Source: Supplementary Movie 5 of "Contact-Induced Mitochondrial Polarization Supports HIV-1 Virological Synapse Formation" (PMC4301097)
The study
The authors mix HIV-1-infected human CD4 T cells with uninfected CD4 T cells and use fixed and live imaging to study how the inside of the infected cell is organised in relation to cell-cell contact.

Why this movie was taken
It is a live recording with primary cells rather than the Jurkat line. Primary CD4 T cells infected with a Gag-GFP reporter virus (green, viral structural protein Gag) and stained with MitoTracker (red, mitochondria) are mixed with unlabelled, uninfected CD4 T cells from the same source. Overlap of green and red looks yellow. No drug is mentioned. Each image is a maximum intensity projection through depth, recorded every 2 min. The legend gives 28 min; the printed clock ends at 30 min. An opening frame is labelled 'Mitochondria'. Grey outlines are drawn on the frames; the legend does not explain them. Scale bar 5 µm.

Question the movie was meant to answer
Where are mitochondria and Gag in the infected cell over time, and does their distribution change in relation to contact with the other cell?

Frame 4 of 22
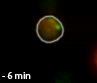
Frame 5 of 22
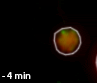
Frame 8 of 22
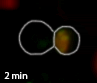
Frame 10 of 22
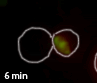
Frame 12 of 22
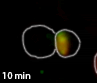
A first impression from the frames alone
The cell contents shift to the synapse within 2 min of touch. Frames: at 0 min MitoTracker fills most of the cell with about 40% in the contact-side half. At 2 min about 77% is there and the far half is nearly empty. The background asks about distribution; the near-complete shift in one sampling interval is the striking part. Established: organising-centre reorientation in immune synapses takes minutes. Inference: transport, docking of the organising centre, or tipping of the whole cell could all be this fast.

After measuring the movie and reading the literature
Infected cell's contents shift within two minutes
In one filmed HIV-infected T cell, mitochondria and viral Gag protein go from evenly spread to mostly on the side touching another T cell between two images two minutes apart; the source paper already prints and counts this, and a flat projection cannot show whether the contents moved or the whole cell turned.

The mechanism cannot be tested here: the movie is a flat projection every 2 min with no nucleus, centrosome or surface mark.

What is seen, in one cell: an HIV-infected primary T cell touches an uninfected one, and in the next image its mitochondria and Gag lie mostly on the contact side. The contact-side half carries 40% of the mitochondrial signal at 0 min (37-44% across analysis choices) and 79% at 2 min (71-81%); Gag goes from 46% to 78%. "Near-complete" is too strong. Only 39% of the cell area is dark at 2 min, the proximal third holds 48%, and the asymmetry eases to 69% at 4 min before passing 80% at 8 min. On separation at 26 min it drops to 42%.

A shift within one sampling step occurs in 3 of 4 stable-contact movies, but only this one is even at touch and one-sided two minutes later. One Jurkat pair waits until 4 min (60% to 97%); the second primary cell is already at 75% in the first touching frame; the other Jurkat cell takes until about 24 min. The single transient-contact movie shows no shift.

This is the source paper's own result. Fig. 2A prints this very cell at 0 and 2 min with line scans, and Fig. 2B counts 25 contacts, about eight of them at 2 min. Figs 3-6 show fixed-cell or other assays and no further live contact. The file is Supplementary Movie 4, not 5.

The reader listed transport, docking of the organising centre and tipping of the cell without choosing. I favour active polarisation, at about 65%, mainly on endpoint experiments outside this movie: microtubule, calcium, Drp1 and CD4 dependence. Tipping remains open at about 27%. A half-ball of organelles along the viewing axis fills the disc, and tipped to within 30 degrees of the image plane it gives 70-97% on the near side; a merely off-centre nucleus gives at most 62%, too little. The brightest Gag point changes bearing by 65-102 degrees per interval before touch, but the mitochondrial texture does not turn consistently. Total brightness falls from 37.6k to 22.1k and rebounds to 34.0k while the cell stays polarised, so it decides nothing. The paper does not discuss turning, and my few searches found nothing on it at this synapse.

Fast 3D imaging with surface, nuclear and centrosome marks would decide. The observation is real, variable between cells, and already published.

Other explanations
1. The whole cell tips or rolls, turning an existing vertical cap towards the neighbour (about 27% as the main cause here). FOR: a half-ball in maximum projection gives near half about 0.5 when vertical, 0.70 at 30 degrees tilt and 0.97 at 0 degrees, and its summed signal falls as it tips; the movie goes 0.40 to 0.79 and 37.6k to 22.1k. The brightest Gag-excess point lies at 12, 114, -174 and -109 degrees at -6, -4, -2 and 0 min, a one-way 65-102 degrees per step if it is one object. sm6 being one-sided in the first touching frame also fits a cap that was already there. AGAINST: spot identity is unproved; polar correlation of red texture gives -30, +60, -10 degrees (r 0.53-0.69) and of green +35, +70, -25 (r 0.71, 0.60, 0.18), so no consistent spin; summed red rebounds to 34.0k at 4 min with near half still 0.69, so the sum is not diagnostic; my other model (eccentric nucleus) gives only 0.62 in maximum projection even when fully tipped, so turning needs a strongly one-sided cap; the transient-contact cell shows no crescent in 62 min. 2. Focus or brightness change alone (about 5%): cannot easily keep one-sidedness over eleven intervals and reverse it on release. 3. Misplaced drawn outline (about 3%): contact is visible in DIC.

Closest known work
Nearest: PMC4301097 (source, opened): same cell, same time points, same claim; it does not ask whether the cell turned. Nothing of the observation is left as new. PMC3848349 (opened): same group's abstract, mitochondria polarise within minutes of contact, with Gag; no kinetics plotted. PMC3164651 (opened, passages): fixed-cell electron microscopy, complete organelle polarisation in 75% of infected cells with budding virus at the synapse; no timing. PMC5068534 (opened, passages): LFA-1 beads trigger organising-centre polarisation in infected cells; no 2-min organelle jump in the passages read. PMC2965768 (opened, passages): contacts form preferentially through a preformed Gag-rich uropod, the nearest support for a pre-existing pole meeting the target; differs because this cell is round and shifts after touch. PMC6334456 (opened, passages): Env within minutes, Gag afterwards; its Env movie was sampled every 10 min. PMC7817182 (opened, passages): centrosome translocation at the immune synapse; no virus.

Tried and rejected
My first draft counted 2 of 2 other movies; sm3 had been viewed but not measured, and on measuring it did not repeat, so the count is now 2 of 3. Summed intensity cannot separate turning from transport because frame brightness varies as much as the predicted effect. Polar correlation gave weak, inconsistent rotations, so no spin is claimed. Segmentation errors: a check took the target or wrong region in frames 13, 17, 21 and 22; a check took another cell in sm3 at 4 min (frame 14), so that time is missing there. In sm6 no target is in view before touch, so near-half has no pre-contact value. Searches for whole-cell turning of lymphocytes at contact gave no direct hit in the titles and openings returned; weak evidence of absence.

